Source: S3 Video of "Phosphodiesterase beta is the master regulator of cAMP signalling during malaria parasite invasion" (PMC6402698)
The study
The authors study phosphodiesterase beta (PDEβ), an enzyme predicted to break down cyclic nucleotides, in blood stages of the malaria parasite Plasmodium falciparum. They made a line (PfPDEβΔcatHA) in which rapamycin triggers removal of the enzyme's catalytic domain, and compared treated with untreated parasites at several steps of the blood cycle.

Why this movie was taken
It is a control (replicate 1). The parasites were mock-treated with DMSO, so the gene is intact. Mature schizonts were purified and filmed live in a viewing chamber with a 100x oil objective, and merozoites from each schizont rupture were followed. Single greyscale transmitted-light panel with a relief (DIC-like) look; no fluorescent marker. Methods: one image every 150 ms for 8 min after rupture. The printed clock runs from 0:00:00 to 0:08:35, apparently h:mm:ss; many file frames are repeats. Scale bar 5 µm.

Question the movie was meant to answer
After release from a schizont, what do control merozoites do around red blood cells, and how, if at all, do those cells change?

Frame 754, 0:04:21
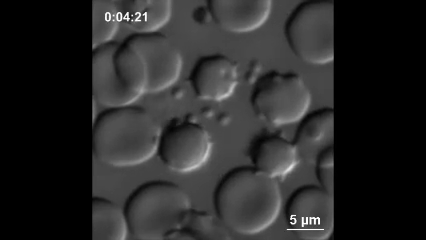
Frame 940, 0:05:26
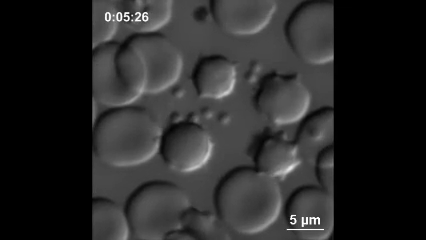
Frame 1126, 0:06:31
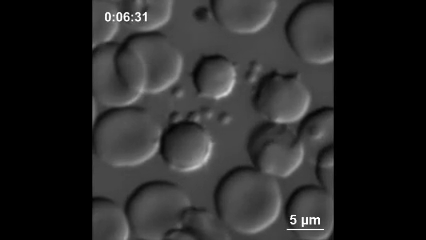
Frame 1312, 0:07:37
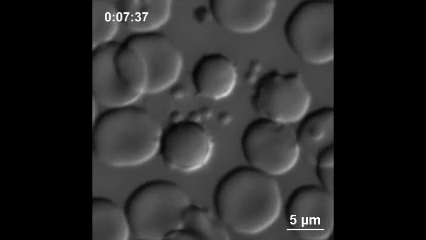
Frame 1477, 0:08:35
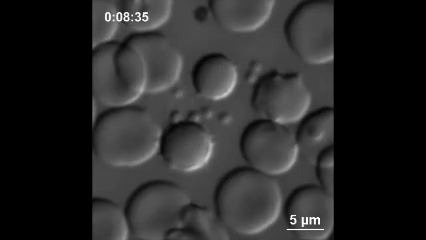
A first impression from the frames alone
Last cell to spike is the only one to recover, and it started as a cup and ended without one. Frames: this cell spikes last (about 3:16-3:32), is a smooth disc by about 7:26 and does not regain its initial deep hollow by 8:35. The three earlier responders stay altered. Established: cup shape means a bias toward inward bending. Inference: the starting bias may offset outer-leaflet expansion, so the host's initial shape, not only the dose of parasite material, could predict recovery. The missing hollow would then be a residual outward bias. A smaller parasite dose, or entry versus failed entry, could also explain the difference.

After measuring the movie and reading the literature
Spiky red cell recovers; starting shape unproven
One of four red blood cells that turned spiky after malaria parasite contact became smooth and broad again before filming stopped, but a hollow starting shape is not shown to be the reason, because none of three hollow or folded cells in a second control film recovered while watched.

When malaria merozoites engage red cells, the cells often turn spiky (echinocytosis) and later relax. The first reader noticed that of four such cells in a control film, the last to spike was the only one to recover, and that it began hollow and ended without a hollow. They suggested that an inward starting bias helps recovery.

First, the limits. The claim needs starting shape, parasite number and entry scored across many hosts followed for longer. That cannot be done here: one host recovered, entry is not resolvable, and these films end early.

The observation holds for 1 of 4 hosts. The cell was 51 px wide at the start, 38-40 px while spiky, and 54-55 px at the end. It spiked at about 3:17-3:20, began to spread near 5:55, and was a smooth disc by about 7:20. Drift was at most 0.1 px. The other three look rounded or spiky at 8:35, by eye only.

The interpretation is not supported. In control replicate 2, 0 of 3 hollow or folded-looking hosts recovered while watched; the clearest cup shrank from 53 to 39.5 px and was still contracted about 4 min after spiking. That is weak counter-evidence, since the film stops there and exposure may have differed. In the main film the hollow had already gone before spiking: contrast fell from 58 to 38 at frame 440 and 11 at frame 550, while an unspiked hollow cell in S6 stayed at 53-58. But this order did not repeat: the S4 cup deepened after contact and still measured 25-27 just before its spikes. It is a one-cell detail.

Recovery itself is known. Published P. falciparum echinocytosis lasts 313-576 s, or 5-10 min. The three unrecovered hosts were watched for only about 325-385 s, so the film may have ended too soon. Why the last responder was fastest, at about 245 s and below that published range, is not explained. Lighter exposure is plausible, as only brief contacts were visible. Completed entry is another possibility, because blocked entry often leaves cells spiky even at 30 min. Both are inferences.

The source paper counts echinocytosis per rupture (Fig 4C); the passages I read do not report recovery or starting shape. Searches found no paper linking starting shape to recovery, which lends the idea no support.

Verdict: a real but ordinary recovery in one cell, with its cause untested. Blinded counts of contacts and entry over longer films would decide between dose, entry and shape.

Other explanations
These concern why this cell was faster. None has a decisive test here: contacts were not counted blind, entry is not resolvable, and n = 1 recovered host.

1. Smaller parasite dose (about 40%). For: brief visible contacts only (rim dent at frames 190-214, merozoite at its edge at about 247-289, another at 325-334), while the large and upper cells carry several at once. Against: contacts above or below the cell may be missed; no dose-recovery count exists.

2. Completed versus failed entry (about 30%). For: blocked invasion often left echinocytes unrecovered even at 30 min; a faint spot near the top rim at frames 529-577 and a small notch there from about 1189 to 1400. Against: both are near the resolution limit and beside a neighbouring cell; no entry seen.

3. Starting cup offsets outward bending (about 10%). For: this one cell. Against: recovery in 1 of 4 hollow or folded starters (this cell plus 0 of 3 in S4), and the hollow was gone before spiking here. Weakness of this counter-evidence: the S4 hosts were watched only about 4-5 min after spiking, may have had more parasites, one looked folded rather than cupped, and one became a smooth sphere without clear spikes. So the idea is unsupported, not excluded. A tilted dimple could also look like a cup.

4. Focus, drift or display artefact (under 3%). Against: drift is at most 0.1 px and width changes steadily over minutes.

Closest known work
Nearest opened: PMC3515438 (P. yoelii with P. falciparum time-lapse; passages). Same: P. falciparum echinocytosis of 426 s (313-576 s), then shape normalises. Differs: starting shape not mentioned in the passages read.

PMC4344246 (Weiss 2015; passages). Same: 5-10 min and return to biconcave; often no quick recovery when AMA1-RON2 is blocked; outer-leaflet insertion with flippase correction proposed. Differs: starting shape not in the passages read.

PMC6474605 (stomatocyte-discocyte-echinocyte model; not opened, abstract opening only). Same: shape follows leaflet-area balance. Differs: no parasite.

PMC13090196 (in silico invasion and erythrocyte morphology; queried in a check, no match for stomatocyt, echinocyt or recover; abstract opening). Differs: no recovery from spiking found.

Left as new: only the 1-host detail that a hollow faded before spikes formed.

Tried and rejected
Against my own reading: hollow loss before spiking failed to repeat in S4 (28, then 67, then 25-27 up to spiking). For the folded S4 cell and the S4 top cell the hollow measure rose to over 100 as they contracted, which is edge capture, so it cannot be read there. The fourth cell's 245 s falls below the published range of 313-576 s.

Failed methods: gradient segmentation of area; widths for the other main-movie hosts and left control; fixed-position hollow index, replaced; a zoom that missed the cell. Internal parasite search inconclusive. Searches on starting shape and recovery gave no direct match.

